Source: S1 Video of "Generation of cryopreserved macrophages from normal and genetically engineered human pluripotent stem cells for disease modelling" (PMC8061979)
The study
The authors differentiate human induced pluripotent stem cells (iPSCs), from a healthy-donor line and from isogenic lines engineered with disease-associated mutations (SNCA, GRN, MECP2), into macrophages, and compare live and cryopreserved cultures in marker, cytokine and uptake assays.

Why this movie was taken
It is the uptake assay for the unengineered parental line 01279, using live (never frozen) macrophages. Cells were plated at 15,000 per well of a 96-well plate in medium with M-CSF and IL-1beta; 24 h later S. aureus bioparticles labelled with pHrodo Red were added (0.5 µg per well). Single panel: phase contrast (grey) overlaid with red fluorescence. pHrodo is a pH-sensitive dye that fluoresces more brightly in acidic surroundings, such as a phagolysosome. Images were taken on an IncuCyte S3 at 10x about every 2 h for 6 days; the printed clock runs from 0d 1h 39m to 6d 0h 0m. Scale bar 400 µm; field 1.75 x 1.29 mm.

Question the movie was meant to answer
Do these macrophages take up the labelled particles, and how do the red signal and the culture's appearance behave over the recording?

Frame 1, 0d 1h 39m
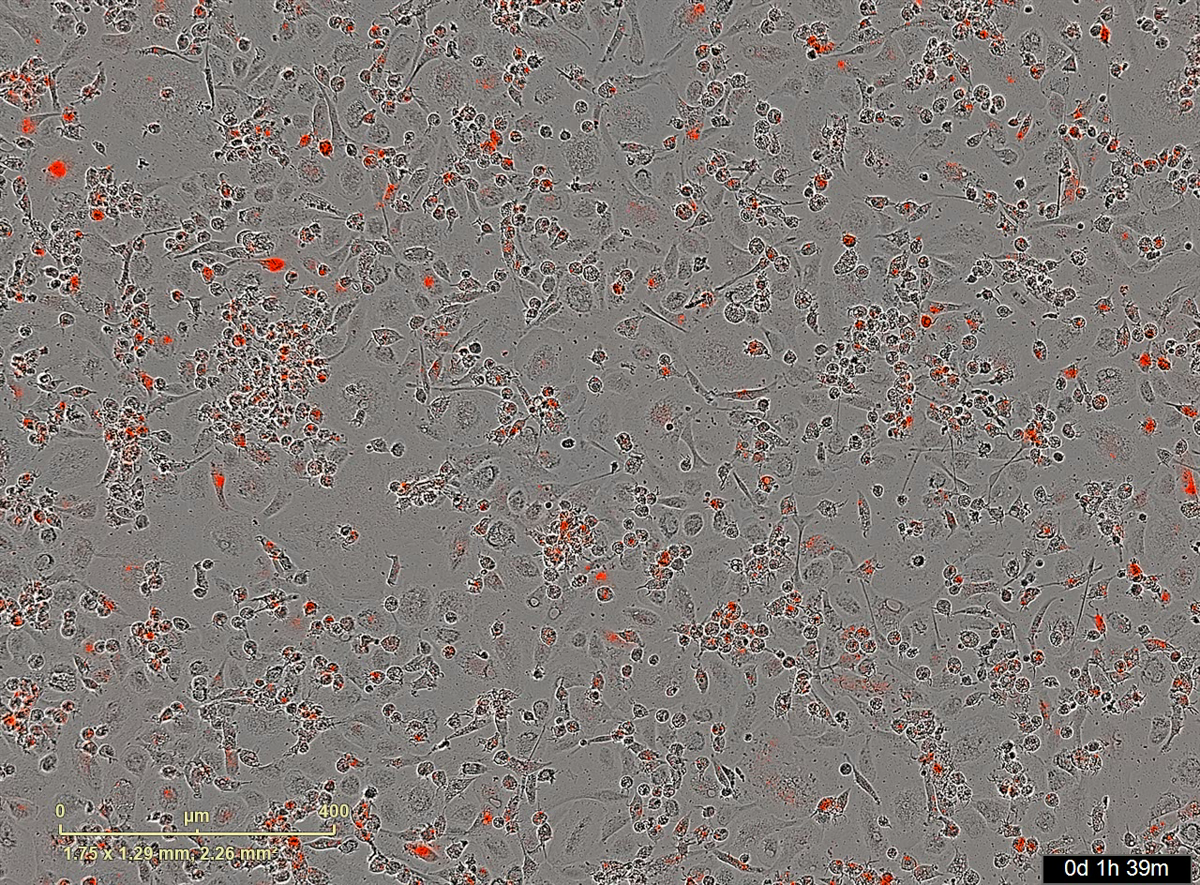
These are human macrophages derived from iPSCs, kept alive by M-CSF and exposed to IL-1beta, which would probably push them toward an inflammatory state. Macrophages bind bacteria through scavenger, Toll-like and opsonic receptors, wrap actin-driven membrane around them and seal them into phagosomes. Proton pumps and fusion with lysosomes then acidify that compartment. Because pHrodo brightens as pH falls, the assay probes both steps, swallowing S. aureus particles and acidifying them, and then how long the signal and the cells last.

The culture is already well into uptake at 1 h 39 min. pHrodo shines as spots inside many rounded cells and fills the bodies of a few spindle-shaped ones. The medium shows only a weak, even haze and is peppered with fine dark specks, probably free particles that do not light up. In mouse macrophages, pHrodo S. aureus particles that were free or bound to the surface gave no signal (PMC5012892), so the bright spots are most likely internal. Loading is uneven: well over half of the compact cells show little signal, so they have probably eaten less or acidified more slowly.

The population is mixed in shape: compact round cells, many piled into clusters, sit among elongated cells and broad, thin, granular ones firmly spread on the plastic. The clusters may reflect mutual adhesion or gathering around particles; one frame cannot tell which.

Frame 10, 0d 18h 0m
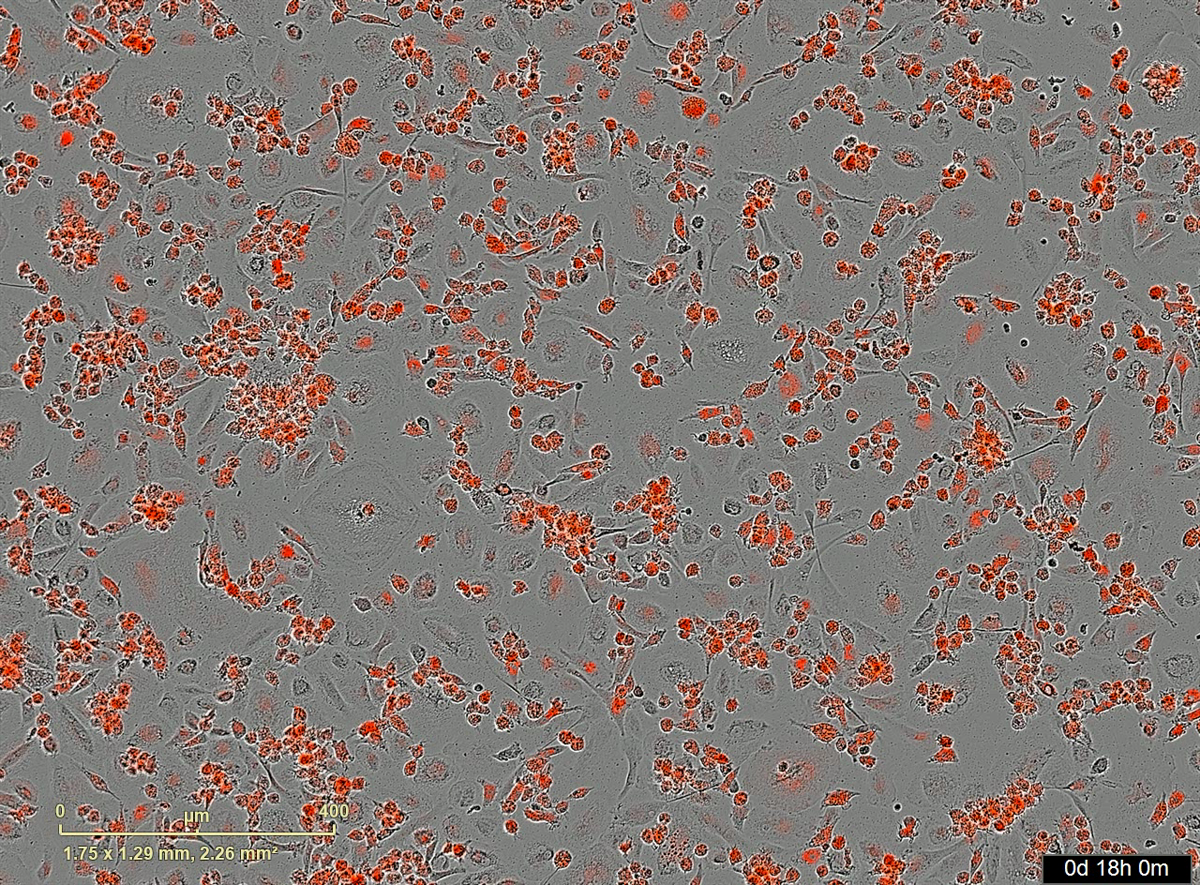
The macrophages have gone from patchy early uptake to near-universal loading. The typical compact cell's pHrodo rises about fourfold between 1 h 39 min and 8 h, then by only about another third up to 18 h, when roughly nine in ten compact cells carry clear signal. The weak haze in the medium is gone by about 4 to 6 h, so the gain fits particles accumulating in acidic phagosomes. The slowdown is probably not exhaustion of the supply, because the medium between cells is still about as densely specked with what look like free particles at 18 h as at the start. Full cells, or uptake balanced by degradation, fit better. Mouse macrophages given pHrodo S. aureus also level off, at about 5 h (PMC5012892).

Cell types differ: compact cells fill brightly, while many broad, flat ones show only faint or diffuse signal. They may have eaten less, or their thinness may dilute the signal. The core of the largest pile lagged until about 8 h and was bright by 12 h, perhaps because piled cells reached settled particles later.

The cells also move, drawing into tighter clusters with clearer plastic between them, so they are actively regrouping. There is no obvious mass detachment or death.

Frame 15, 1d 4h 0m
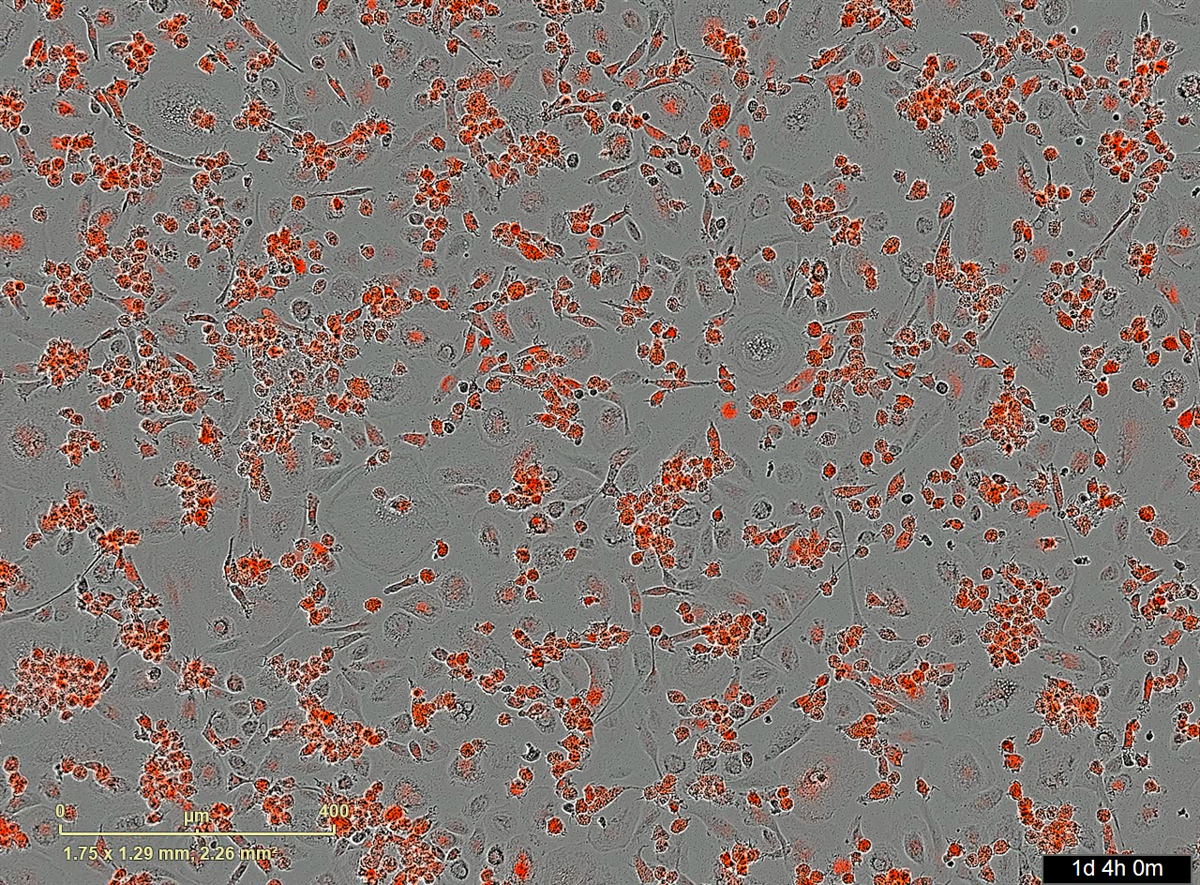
The macrophages have reached a steady state of loading but keep moving. From 18 to 28 h, pHrodo stays bright in most compact cells without a clear further rise, and the medium remains dark, although it still holds many fine specks that are probably uneaten particles. The cells are therefore still holding cargo in acidic compartments, whether because those compartments persist or because continuing uptake replaces what is lost.

The clusters prove temporary. The largest pile loosens from about 20 to 22 h and by 28 h has spread into smaller groups and strands, while a compact pile builds up at the left edge of the field. Its cells keep their signal as they separate, so dispersal does not look like death. Cells join and leave, probably through weak adhesion and crawling, perhaps guided by chemokines.

Very broad, thin cells stay almost in place and remain dim. One carries a small, rounded body over its granular centre throughout; whether that is a neighbour on top or engulfed material cannot be resolved.

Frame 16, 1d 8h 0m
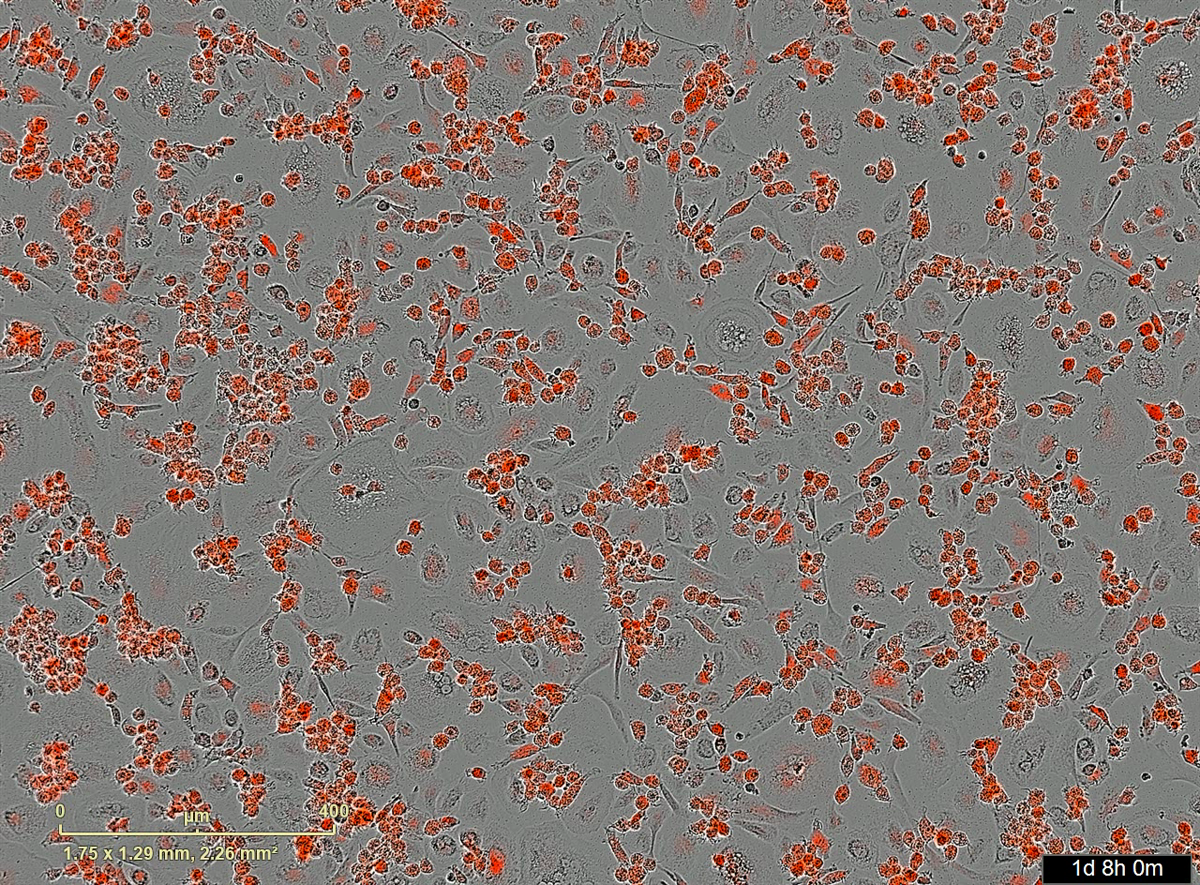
The macrophages remain loaded and keep remodelling their contacts. Between 28 and 32 h pHrodo stays bright in most compact cells with no clear net rise or fall, and the medium stays dark, so acidic cargo is still being held. There is no sign of widespread leakage or loss of cells.

The strands left by the largest pile are condensing again: cells on the left side of the field draw into two dense, many-celled groups, while others form chains elsewhere. Dispersal was therefore one phase of a repeated joining and leaving, probably driven by crawling and reversible adhesion.

The broad cells hold their places relative to one another, and several now show coarser, bubble-like vesicles around their centres. These could be enlarged endolysosomes, macropinosomes or lipid droplets, though focus may contribute. The bodies over the largest thin cell have changed in number and arrangement, which favours small neighbours crawling across it over engulfed material.

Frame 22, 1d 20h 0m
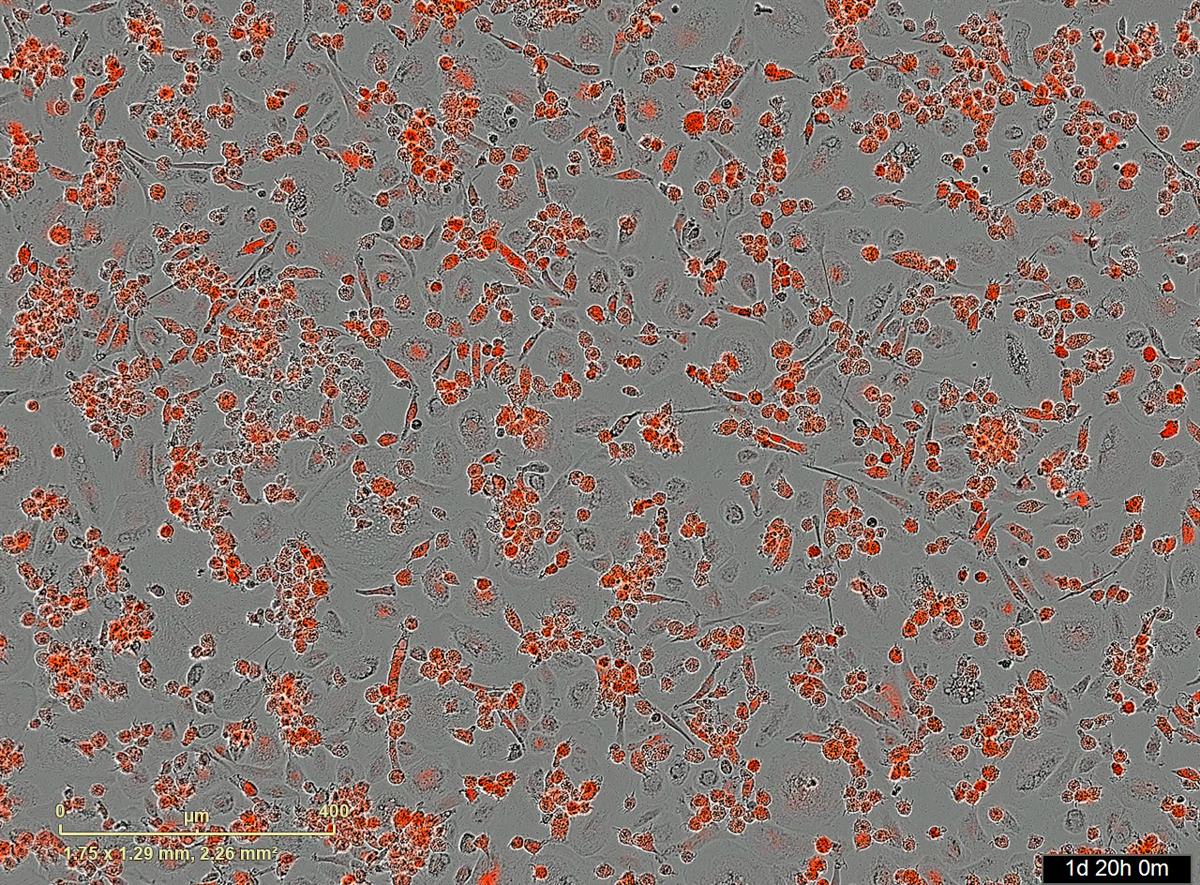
The macrophages keep their acidic cargo while continually exchanging neighbours. From 32 to 44 h the typical compact cell's pHrodo stays level, and the medium remains dark. The fine specks in the medium thin out by roughly a third over these hours while slightly more compact cells carry signal, so particles are probably still being collected. Further uptake therefore probably tops up what the cells retain. There is no widespread loss of acidification or cells.

On the left side of the field, the two dense groups do not simply tighten. Cells spread out of one group by about 36 h, gather into a broad, loose aggregate with neighbours over the next 4 to 6 h, and are partly rearranged again by 44 h. This reinforces reversible adhesion plus crawling. Loaded spindle-shaped cells lie among the round ones, so a full phagocyte can still polarise and probably migrate.

Small, pHrodo-bright cells gather over the largest thin cell and then shift again, strengthening the case for neighbours crossing it. Coarse vesicles persist in some broad cells but become less distinct in others, so they are not a uniform, progressive culture-wide change.

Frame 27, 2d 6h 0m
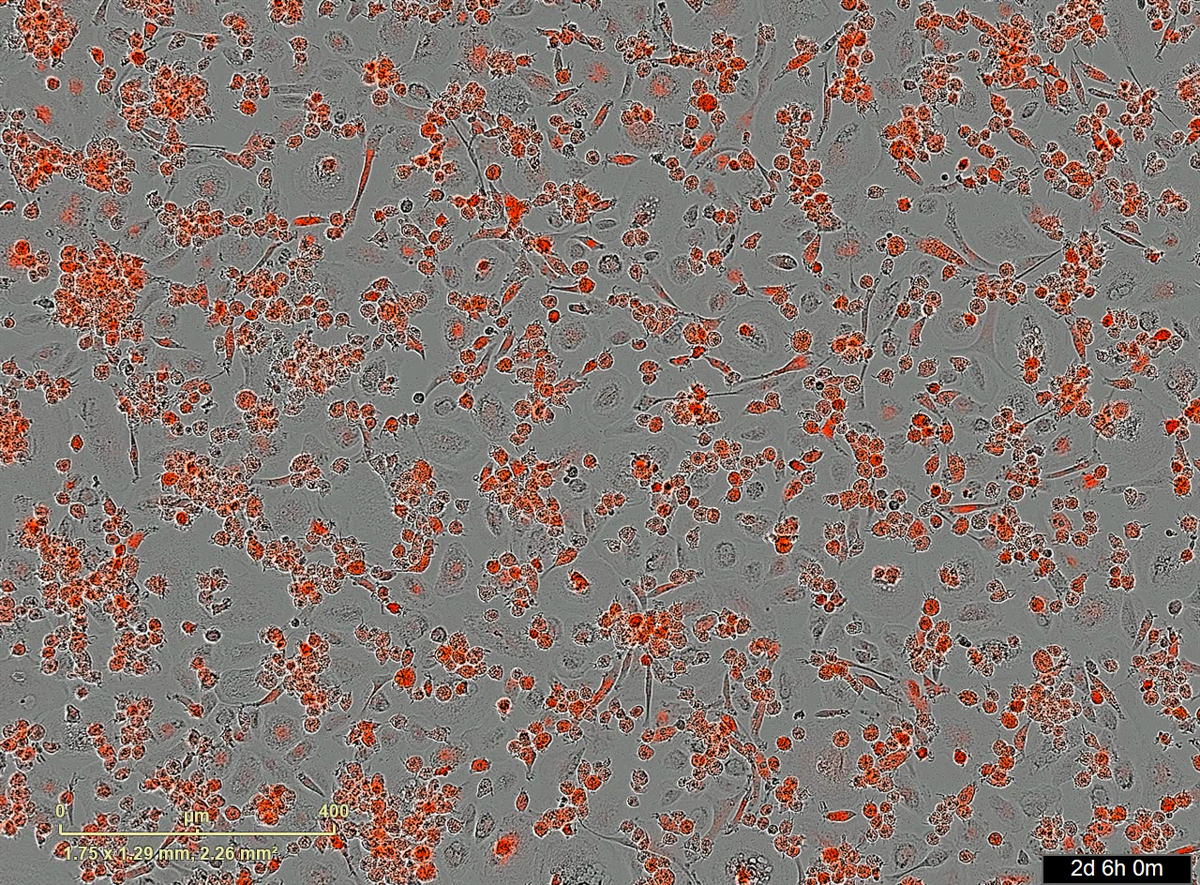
The macrophages still hold acidic cargo more than two days after feeding, but the load per cell begins to slip as the culture fills. From 44 to 54 h compact cells become about 8% more numerous and the typical cell's pHrodo falls by about a tenth, leaving the total almost unchanged. The same label is thus spread over more cells, as expected if cells divide or paler ones arrive, though a small contrast change at 52 h may exaggerate the step. The medium stays dark, and there is no sign of mass death.

On the left side of the field, neighbouring groups go opposite ways. The one nearest the edge compacts into a dense, strongly labelled mound, mostly after 50 h, while the loose aggregate beside it spreads into a broad sheet by about 50 to 52 h and then breaks into smaller groups. Since they share the same medium, local contacts or short-range chemokine cues probably matter more than a culture-wide signal.

Small loaded cells again gather over the largest thin cell, then lie mainly along its margin by 54 h, as expected of crawling neighbours. A broad cell above the aggregate shows coarse vesicles at 50 to 52 h; at 54 h a loaded compact cell sits over its centre, so whether the vesicles persisted cannot be seen.

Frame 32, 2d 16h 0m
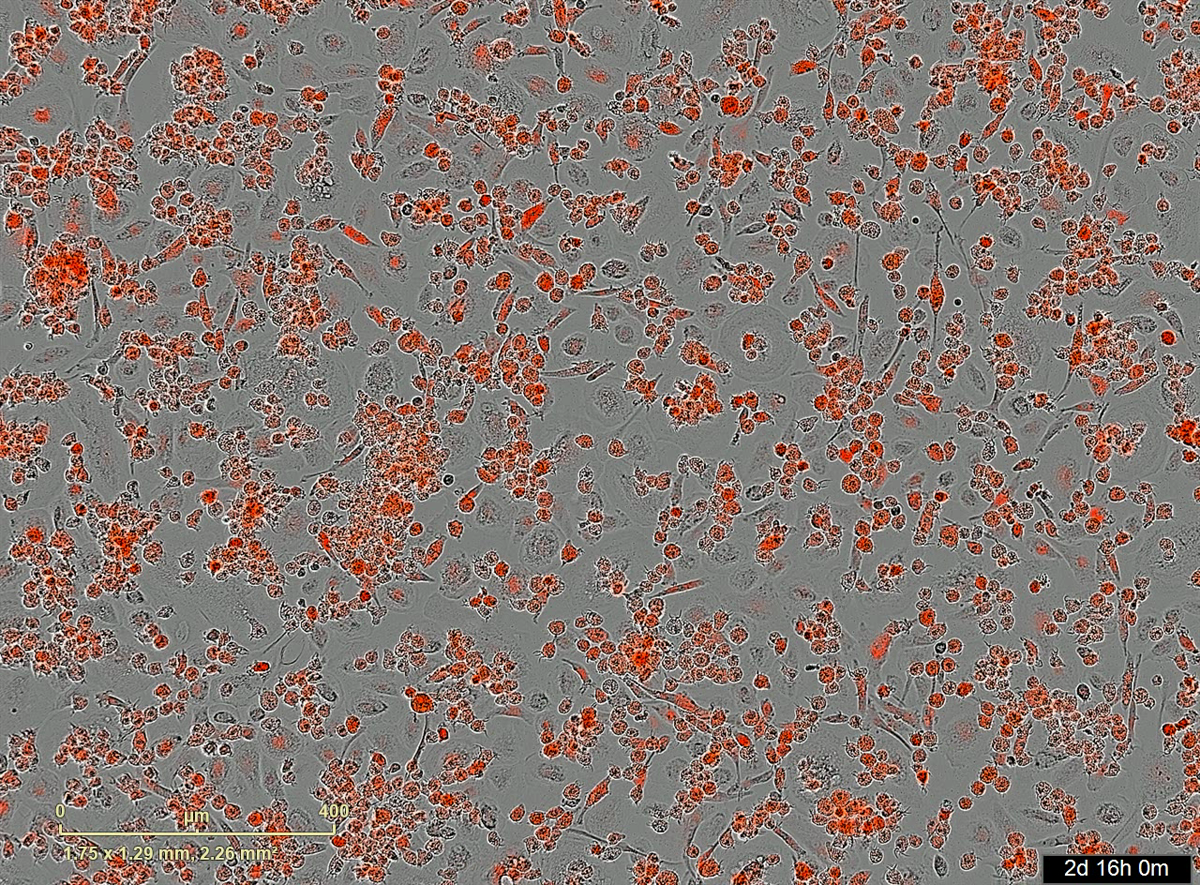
The macrophages stay acidic while the culture becomes more crowded and each cell a little paler. From 54 to 64 h compact cells increase by about a tenth and the typical cell's pHrodo drops slightly, while the total hardly changes. Specks in the medium keep thinning, so some uptake probably continues. There is no sign of widespread death.

On the left side of the field, compact cells gather from about 56 h onward into a large new aggregate by 64 h, in an area that held only scattered cells and a small group at 54 h. Nearby groups thin out over the same hours, so recruitment probably explains most of its growth, with any new cells adding to it; individual cells cannot be followed at 2 h intervals. As the groups thin, broad granular cells beneath them are exposed, still spread and dim: the mobile, loaded cells travel over or around a more stationary population.

The mound nearest the edge loosens and elongates at about 56 to 60 h, then tightens again by 64 h. Even the densest mound is therefore reversible; its brighter core probably reflects stacked cells at least as much as stronger acidification.

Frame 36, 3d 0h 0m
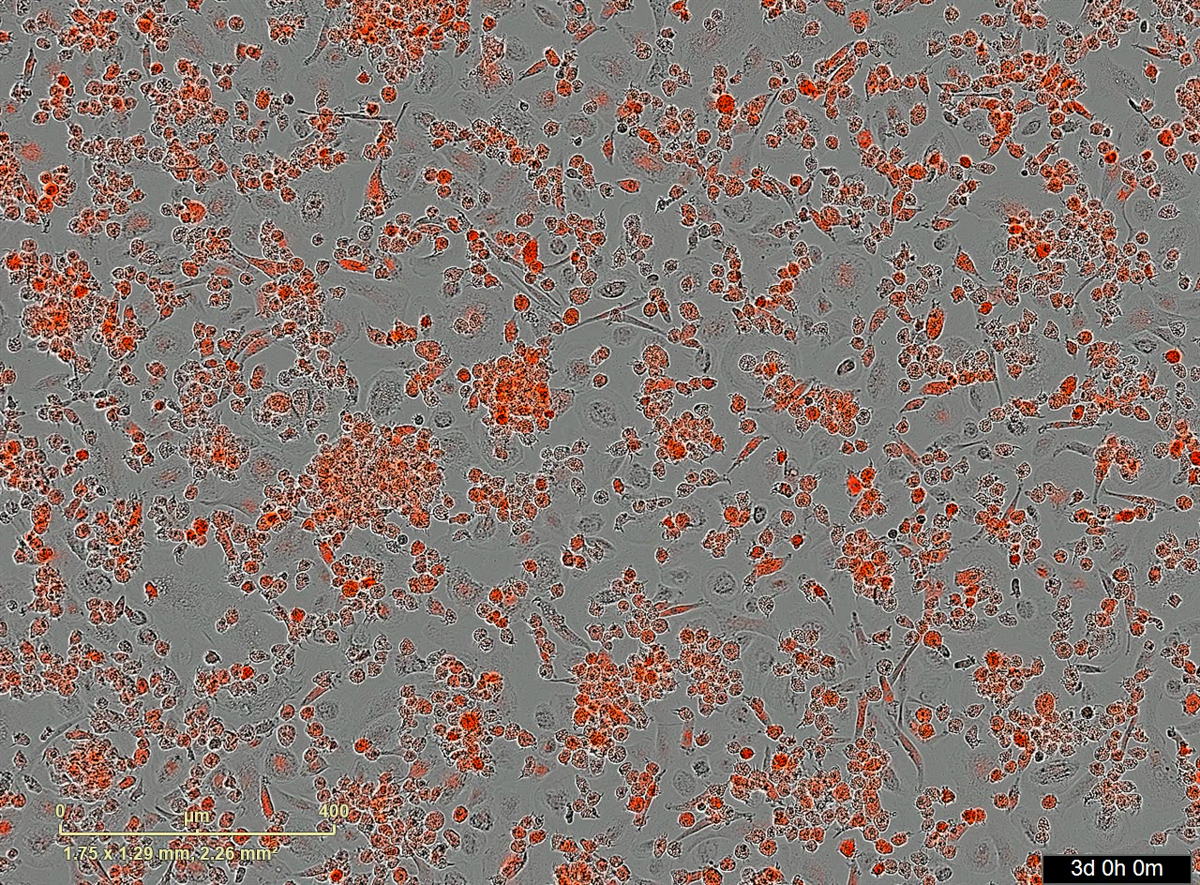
The macrophages are still loaded and acidic at three days, and one group now runs through most of a gathering-and-release cycle within 8 h. In the lower centre, a loose group tightens into a dense, rounded mound by 68 h, loosens by 70 h and separates into lobes by 72 h. Its cells keep distinct outlines and pHrodo signal as they part, which argues against fusion or death and fits reversible adhesion between crawling cells.

Other groups are out of phase. Closer to the field centre, scattered cells assemble from about 66 h into a compact, bright mound by 72 h, while the mound near the left edge opens out from about 68 h. The large aggregate that formed by 64 h instead rounds up and persists, so group lifetimes vary. Local contacts or cues probably set this timing.

The broad cells remain spread and dim between groups. Compact cells continue to become slightly more numerous and slightly paler, most clearly those outside groups, while the total pHrodo is steady. That pattern fits a fairly constant amount of acidic cargo shared among more cells.

